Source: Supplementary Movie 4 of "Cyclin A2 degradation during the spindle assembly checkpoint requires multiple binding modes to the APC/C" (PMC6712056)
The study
The authors ask which short sequence motifs (degrons) in human cyclin A2 control its destruction through the ubiquitin ligase APC/C. They mutate the motifs, singly or together, and follow the tagged proteins in living human HEK293 FlpIn-TRex cells, alongside in vitro work.

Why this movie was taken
It shows the ΔKD1A mutant, in which three known motifs (KEN box, D1 box and ABBA motif) are disrupted, in unperturbed mitosis (no checkpoint drug). It is to be compared with wild-type cyclin A2 in a companion movie. Green is eGFP-cyclin A2 ΔKD1A, induced with doxycycline; magenta is DNA (SiR-DNA); grey is bright field. Cells were synchronised with thymidine and released before confocal imaging (40x water lens). Single merged panel. The printed clock is hh:mm, from -00:15 to 00:54, about 3 min per frame; zero is probably nuclear envelope breakdown, but this is not stated for the movie. No scale bar is given.

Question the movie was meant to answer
How does the level of this mutant cyclin A2 behave over time as a cell goes through mitosis, judged against its DNA?

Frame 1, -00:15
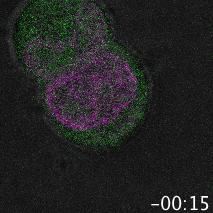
Cyclin A2 activates CDK2 and CDK1 to drive S phase and entry into mitosis. In other human cells, the APC/C with Cdc20 starts ubiquitinating it soon after nuclear envelope breakdown, even while the spindle checkpoint still protects cyclin B1 and securin [PMC5717348]. Degrons dock it onto the APC/C. The ΔKD1A mutant lacks three of them (KEN, D1 and ABBA), so the test is whether destruction is abolished, merely delayed, or sustained by another motif. Because doxycycline drives expression, the eGFP level reflects synthesis minus degradation.

The central HEK293 cell is still before envelope breakdown, in late G2 or perhaps earliest prophase. Its chromatin fills one large nucleus with a smooth, sharp border, is denser along the periphery and in interior clumps, and leaves gaps that are probably nucleoli; no separate chromosomes are resolved. The mutant cyclin is plainly present at nearly the same level in nucleus and cytoplasm; the DNA signal overlying it in the merged image makes the nucleus look emptier than it is. Cyclin A2 is only nuclear in S phase and becomes both nuclear and cytoplasmic from the S/G2 border [PMC7812317], so an even distribution fits late G2, and wild-type cyclin in the companion movie looks the same. A neighbouring cell also contains the cyclin. This frame sets the starting level; it cannot yet show stability.

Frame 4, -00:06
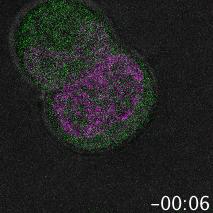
The central cell is now moving into prophase: its chromatin is compacting while still confined to the nuclear territory. For most of the interval the DNA kept its nearly continuous peripheral rim. By -00:06 that rim has broken into clumps, and short dense segments with clearer gaps fill the interior, though individual chromosomes are still not resolved. In human cells, rising CDK activity, to which cyclin A2 contributes, drives this step partly through condensin II, while lamina-bound chromatin lets go of the envelope. The cell's angular lower edge also became rounded early on, perhaps the start of mitotic rounding.

The mutant cyclin persists at an unchanged level, to within a few percent, and still fills nucleus and cytoplasm almost equally. Because there is little contrast across the nuclear border, its distribution cannot report whether the envelope is still a barrier; that rests on the intact outline of the chromatin. Since even wild-type cyclin A2 is normally stable before envelope breakdown, persistence here says nothing yet about the degrons.

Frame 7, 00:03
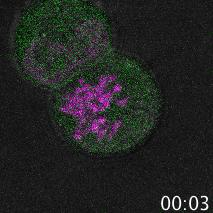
The cell has crossed from prophase into prometaphase. By -00:03 its chromatin had condensed into distinct threads, still bounded by a rounded nucleus. At zero that outline was lobed and deeply indented, with dense chromatin along its edge, and by 00:03 the boundary is gone: thick chromosomes lie in an irregular cluster, their arms projecting into the cytoplasm. In other human cells, centrosomal microtubules and dynein pull on the envelope and help tear it as CDK1 dismantles the lamina and pores; the indentation may reflect that, though no microtubules are labelled. Spindle capture has probably begun gathering the chromosomes.

The chromatin, rather than the cyclin, places envelope breakdown at about zero, because the mutant was already spread almost evenly through nucleus and cytoplasm and simply remains so around the chromosomes. Its overall level shows no drop, only a slight rise at zero that may come from the cell rounding up. Wild-type destruction normally starts soon after this point, so the degron test is only beginning; three minutes cannot separate stability from delay.

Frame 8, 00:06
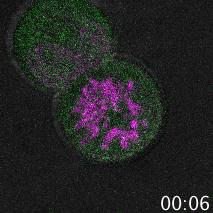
The cell is in prometaphase and its chromosomes are being reorganised. In three minutes they have gone from an off-centre, irregular cluster to a broad, incomplete ring nearer the middle of the cell, around a chromatin-poor core. In other human cells, early prometaphase chromosomes often form such a ring around the nascent spindle, as microtubules and arm-ejecting forces keep the spindle interior clear and place kinetochores where they can be captured. That probably explains the core here, although the spindle is unlabelled and a single optical section could make a shell look like a ring. No metaphase plate has formed. The cell outline is also somewhat rounder, consistent with continued mitotic rounding.

The mutant cyclin remains throughout the cytoplasm and within the core, at the 00:03 level to within a few percent. Rapid loss has clearly not begun, but wild-type cyclin in the companion movie has not measurably fallen by this time either, so the degron mutations have not yet made a visible difference.

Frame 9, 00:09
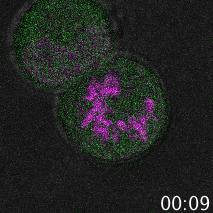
The cell is still in prometaphase, and its chromosomes are being moved around without yet forming a plate. The incomplete ring has become an open arc: chromosomes on one flank of the core, neither next to the neighbouring cell nor opposite it, have shifted or left the optical section, and the chromatin-poor region now reaches toward the cell edge there. The remaining chromosomes look more compact, with several short rods resolved, which fits continuing condensation, although focus could contribute. Microtubule attachment and motor-driven movement probably underlie the rearrangement. A tilting or rotating spindle would also change a ring into an arc in one section.

The mutant cyclin still fills the cytoplasm and the cleared region, with no convincing fall since 00:06. About nine minutes after probable envelope breakdown this is not yet strong evidence of delay: wild-type cyclin in the companion movie has only just begun to fall, by roughly a tenth to a sixth. The two proteins are just reaching the time at which a difference could show.

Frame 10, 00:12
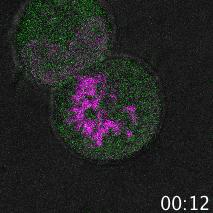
The cell remains in prometaphase, and its chromosomes are beginning to draw together. The open arc has consolidated into a thicker, more continuous mass along one flank of the cell, slightly toward the neighbour. On the opposite flank, the group has thinned to a short rod and a small fragment, both lying closer to the main mass even after allowing for a small drift of the whole cell. This fits early congression, in which kinetochore motors and microtubules bring outlying chromosomes toward the future plate. Spindle rotation or chromosomes leaving the optical section could produce part of the change. The mass is still ragged and off-centre, with gaps, so it is not a metaphase plate.

The mutant cyclin still fills the cytoplasm and the spaces among the chromosomes, with no fall beyond the noise. The non-mitotic neighbour looks brighter, but its expression level may simply differ. By this time wild-type cyclin in the companion movie has lost roughly a third, so persistence of the mutant at 12 minutes is the first real sign that its destruction is slowed or delayed; it does not show that the mutant is stable.

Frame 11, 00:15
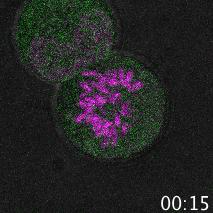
The cell is still in prometaphase, and its chromosomes are still being rearranged rather than settling into a plate. The thick mass has opened into many short, separately resolved rods, spread widely across the side nearer the neighbour and around a small chromatin-poor space. Some at the periphery point outward, as chromosome arms do when ejection forces push them away from the spindle while kinetochores are held nearer its axis. The isolated rod and fragment on the far side are no longer separate there; they may have joined the group or left the section. A spindle turning so that the ring is seen more nearly face-on, or a focus shift, could also produce this spread, so the consolidation I read as early congression at 00:12 was at least partly a matter of view.

The mutant cyclin remains throughout the cytoplasm and between the rods, with no decline beyond the noise. Fifteen minutes in, rapid prometaphase destruction looks increasingly unlikely, but slow loss remains possible.

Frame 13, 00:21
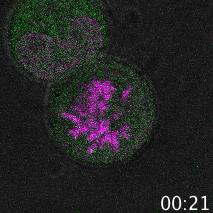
The cell is still in prometaphase, but its chromosomes are being drawn toward a common band. The widely spread rods of 00:15 narrowed by 00:18 into an elongated group, and by 00:21 much of the chromatin forms a ragged column with denser clusters at its two ends. One rod has stood apart beside the column, on the flank, since 00:18, and other arms project outward, so alignment is incomplete. Kinetochore motors and microtubules are probably pulling chromosomes toward the spindle equator while some still lack stable attachment to both poles; such stragglers normally keep the checkpoint on. Spindle rotation could also turn a ring partly edge-on and narrow it.

The mutant cyclin has begun to fall: it held through 00:18 and by 00:21 is down to roughly three quarters to four fifths of its early prometaphase level, while the neighbour's signal is undiminished. That favours degradation over general bleaching. A large pool still survives at 21 minutes, when wild-type cyclin in the companion movie is down to about a quarter, and the checkpoint here is still probably active.

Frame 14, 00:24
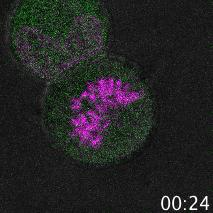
The cell is still in prometaphase, but its chromosomes are more gathered than before. The ragged column has become a curved band that bends around a chromatin-poor region on the side away from the neighbour. Fewer arms project from it, and the rod that stood apart at 00:21 is no longer separate; it may have joined the nearby end of the band or left the section. This fits continued congression, with kinetochore motors and microtubules drawing in stragglers, but the bend and remaining gaps show that no flat plate has formed. The band's changed direction suggests the spindle is also turning or tilting, so the 00:21 column was not yet a settled equator.

The mutant cyclin still fills the cytoplasm and edges down again, to roughly three quarters of its early prometaphase level, while the neighbour stays bright. The single step is small, but it continues the fall that began at 00:21. Most of the pool survives at 24 minutes, so the mutant is being lost slowly and late, with the plate still unformed.

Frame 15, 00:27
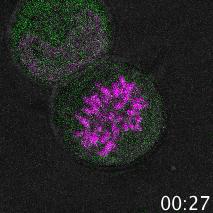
The cell is still in prometaphase or at most late congression, and its chromosomes are probably now being seen down the spindle axis. The curved band of 00:24 has become a broad rosette of short rods, several pointing outward around a centre with sparser, fainter chromatin. In other human cells, a prometaphase ring or a forming plate looks like this end-on, with arms pushed outward and kinetochores held closer to the spindle. A turning spindle explains such a wholesale change in three minutes better than chromosomes scattering, although real dispersal or a focus shift cannot be excluded. The gathering I read as congression at 00:24 was therefore at least partly a matter of view, and this frame cannot show whether the plate is flat.

The mutant cyclin remains in the cytoplasm and between the rods at about two thirds of its early prometaphase level, a little below 00:24, while the neighbour is unchanged. The slow decline therefore continues, one small step at a time, and a large pool still survives 27 minutes in, when the wild-type protein in the companion movie is almost gone.

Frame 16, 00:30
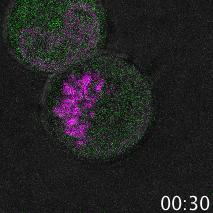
The cell is still before visible anaphase, and its chromosomes now appear as one ragged, thick band lying well off-centre, toward one flank and the neighbour. The broad rosette of 00:27 is gone, and the opposite half of the cell is almost free of chromatin. The whole cell drifted slightly the same way, but far too little to explain this. A spindle that tilted again, so its equator is seen more edge-on, probably accounts for the narrowing, and an off-centre spindle for the position. The neighbour's nucleus also changed outline, so a shift in the optical section may contribute. Gaps and outlying fragments argue against a settled metaphase plate, and no second chromosome group is seen to suggest segregation.

The mutant cyclin is spread fairly evenly across the chromatin-free cytoplasm at about three fifths of its early prometaphase level, slightly lower than at 00:27, while the neighbour stays much brighter. Each step is small, but steady loss in one cell beside an unchanging neighbour fits slow degradation and makes bleaching alone an unlikely cause.

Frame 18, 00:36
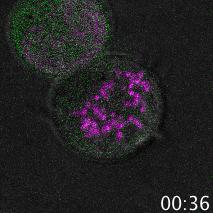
The cell is still before visible anaphase, and its spindle is probably still turning or moving. At 00:33 the ragged band had tightened into the most plate-like arrangement so far, with a clump attached at each end. Three minutes later the chromosomes form an open, broken ring of short rods around a chromatin-poor centre, and the mass has shifted toward the side away from the neighbour. Tilting from edge-on toward face-on explains this better than chromosomes scattering. The neighbour's nucleus also looks different, so a focus change may contribute. The rods do not form two parallel sets, so this is not clearly segregation. In other human cells, cyclin A with CDK1 destabilises kinetochore-microtubule attachments in prometaphase [PMC5706962]; persistent cyclin could be prolonging the rearrangements here, but that is a guess.

The mutant cyclin is now being lost faster. It falls to about half of its early prometaphase level by 00:33 and to about a third by 00:36, in steps larger than any before, while the neighbour's total signal stays level. The quickening comes after the most plate-like view, so it may mark the checkpoint letting go and freeing more APC/C-Cdc20, although no checkpoint marker is imaged.

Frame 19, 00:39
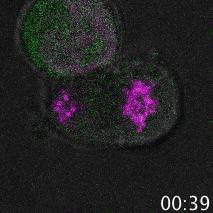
The cell has entered anaphase: its sister chromatids have separated into two sets lying far apart, with nearly chromatin-free cytoplasm between them. In other human cells, this requires the checkpoint to be satisfied, so that APC/C-Cdc20 destroys securin and cyclin B1 and separase cuts cohesin. The cell has also elongated along the separation axis, so spindle elongation (anaphase B) is probably adding to poleward chromatid movement. Each set is compact with a gap near its centre, like a ring seen obliquely. Their unequal size may reflect a tilted spindle cut by one optical section rather than missegregation. No clear cleavage furrow is visible. Such wide separation within three minutes puts onset at or soon after 00:36, so that broken ring may already have been early anaphase viewed obliquely.

The mutant cyclin is very faint between and around the sets, while the neighbour remains bright. Most was therefore lost before or around anaphase, despite three disrupted motifs, which fits slowed rather than abolished destruction; complete clearance is not established.

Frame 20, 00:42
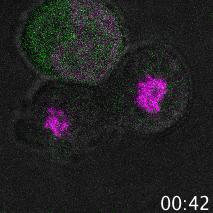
The cell is in late anaphase and probably starting to divide its cytoplasm. The two chromatid sets have moved roughly a third farther apart and their axis has tilted, while the whole cell has lengthened, which fits continued anaphase B. Both sets have become denser. The larger one has also shrunk and lost its projecting arms, and its central gap is nearly closed, as happens in other human cells when chromatids cluster and compact before envelopes reform. The outline now bulges around each set and appears narrower between them, probably an early cleavage furrow driven by RhoA and actomyosin, although the neighbour pressing on one side could also shape it. A small rounded bulge at the pole of the smaller set may be a bleb that relieves cortical pressure.

The mutant cyclin has dropped sharply since 00:39 and is now close to background between the sets, while the neighbour is undiminished. Degradation therefore continues through anaphase, when other work shows APC/C-Cdh1 taking over, and a remaining docking site may still serve the mutant. Wild-type cyclin in the companion movie was nearly gone before its cell reached anaphase, so in this pair the mutant's clearance ends about a mitotic stage later.

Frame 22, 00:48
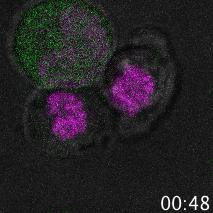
The cell has moved into telophase and its cytoplasm is dividing: the furrow is clear by 00:45, and by 00:48 two daughters lie side by side, though a thin bridge may still join them. Both chromatid masses have swollen, smoothed and become less dense, one with a lobed outline. In other human cells this follows loss of CDK1 activity, as phosphatases reverse condensation and envelopes reform and import protein; no envelope is labelled here. The masses are now closer in size, supporting a tilted section rather than missegregation as the cause of the earlier inequality. They have also moved back toward each other, as the spindle probably stops pushing and the daughters settle together.

The daughters' cortices behave differently. The one nearer the neighbour has lost its polar bulge and is nearly round, but its sister had a ragged, blebbing outline at 00:45, and by 00:48 a tight contour encloses its nucleus while a crescent of cytoplasm wraps its outer side. Uneven actomyosin tension probably squeezed cytoplasm out there.

The mutant cyclin is close to background in both daughters, with no nuclear accumulation, while the neighbour still plainly contains it. Without visible recovery, degradation probably still outpaces any continuing synthesis, so clearance is late but nearly complete.

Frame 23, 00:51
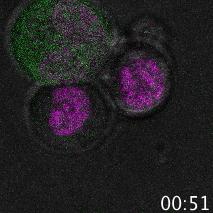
The daughters are in late telophase, rebuilding interphase-like nuclei. In the daughter farther from the bright neighbour, the nucleus has rounded and smoothed, and its chromatin is looser and patchy, with gaps inside. Its sister's two lobes have merged into one oval, also with small gaps. The two nuclei have lost density by similar amounts, so they appear to be decondensing together. This fits chromatin expanding inside reforming envelopes; the gaps may be early nucleoli, but neither is labelled.

The first daughter's cortex still lies close around its nucleus, and the crescent of cytoplasm that wrapped its outer side has drawn back to one rounded bulge, set mostly to one flank rather than directly opposite the sister. This probably reflects actomyosin contraction pushing cytoplasm along into a single bleb, though a shifted section could exaggerate it. A boundary separates the daughters, but final abscission cannot be judged.

The mutant cyclin remains near background in both, with no nuclear accumulation, while the neighbour keeps its pool. That fits APC/C activity persisting after mitotic exit and supports late rather than failed destruction.

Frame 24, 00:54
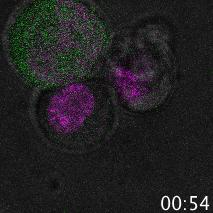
The daughter farther from the bright neighbour is changing shape violently while its sister settles toward interphase. In three minutes its tight cortex and separate side bulge have given way to one elongated, uneven outline, so the bleb's cytoplasm has probably been rejoined with the cell body as cortical tension shifted. Its nucleus, round at 00:51, now appears as a narrow, slanted mass pushed toward the sister, with fainter chromatin beside it. Cytoplasmic flow probably displaced or tilted it partly out of the section; real deformation is possible, but recondensation or DNA loss is unlikely. The sister's nucleus is a smoother oval with fainter chromatin, and it keeps a distinct interior gap, consistent with continued decondensation around what may be a nucleolus.

The mutant cyclin stays near background in both daughters, while the neighbour retains its pool. In this cell it outlasted envelope breakdown by over half an hour, yet was cleared by mitotic exit: destruction is slowed, not abolished. It reached half its early prometaphase level at about 33 minutes, against about 15 in the wild-type companion cell, so the delay in this single pair is near 18 minutes. Another APC/C-binding contact probably remains, which fits the Δall companion cell keeping its cyclin after its chromatin has separated.

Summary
Cyclin A2 activates CDK1 and CDK2 to promote mitotic entry. In other human cells, APC/C-Cdc20 starts destroying it soon after envelope breakdown, even while the spindle checkpoint is active [PMC5717348]. Here one HEK293 cell carries a mutant lacking three APC/C-binding motifs. From -00:15 to -00:03 its chromatin condensed while the mutant filled nucleus and cytoplasm almost equally. By 00:03 the nuclear boundary was gone and the mutant lay among the chromosomes. From 00:06 to 00:36 the chromosomes shifted between rings, arcs and bands, probably because the spindle captured them while turning. The mutant held its level to about 00:18, declined slowly to 00:30, then fell faster. By 00:39 sister chromatids were far apart, implying that APC/C had triggered separase, and about a quarter to a third of the mutant remained; by 00:42 it was close to background. A furrow was clear by 00:45 and two daughters by 00:48, one of them blebbing strongly. Their chromatin then loosened, while the mutant stayed near background through 00:54. The neighbour, which did not divide, kept its pool unchanged, so general bleaching does not explain the loss.

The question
The mutant falls late, but it does fall. Its level shows no clear drop from -00:15 to 00:12. Relative to 00:03, roughly three quarters to four fifths remain at 00:21, three fifths at 00:30, half at 00:33 and a third at 00:36; it is close to background from 00:42, after anaphase onset. In the wild-type companion cell the fall begins by 00:09, half is gone by about 00:15, and little remains at 00:30, before anaphase. The half-way point is therefore delayed by about 18 minutes in this pair. Disrupting the KEN, D1 and ABBA motifs slows destruction without abolishing it, so some other APC/C contact probably remains. The Δall companion cell agrees: its cyclin stays high to 01:24, after its chromatin has formed two masses. These values are approximate, from single cells with noisy merged images and possible continuing synthesis, and spindle tilt hides metaphase timing; the average delay needs many cells.

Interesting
First, the mutant is about equally abundant in nucleus and cytoplasm before envelope breakdown, and so is the wild type in its companion movie. Cyclin A2 normally becomes both nuclear and cytoplasmic from the S/G2 border [PMC7812317], so this probably reflects late G2 rather than the mutations; overexpression could add to it. I am confident of the pattern but less so of the cause. Matched expression of wild type and mutant, imaged through G2 in separate channels, would test it.

Second, anaphase came about 36 minutes after probable envelope breakdown, after repeated changes in chromosome arrangement with no stable plate seen. Cyclin A with CDK1 can destabilise kinetochore attachments [PMC5706962], but the wild-type companion cell entered anaphase at nearly the same time, between 00:33 and 00:36, also after rearrangements and an off-centre plate. A mitotic delay caused by the lingering mutant is therefore not supported here; the spindle may simply tumble in a round cell. Tubulin and centromere labels in three dimensions, in many cells, would test it.

Third, the neighbour keeps its cyclin throughout, with faint, lobed chromatin that sometimes looks like two masses. It might be a G2 cell, or binucleate or polyploid after failed division. Persistence of cyclin is clear; ploidy is a guess, because weak SiR-DNA staining or the optical section could mislead. Z-stacks, DNA quantification and longer tracking would decide.

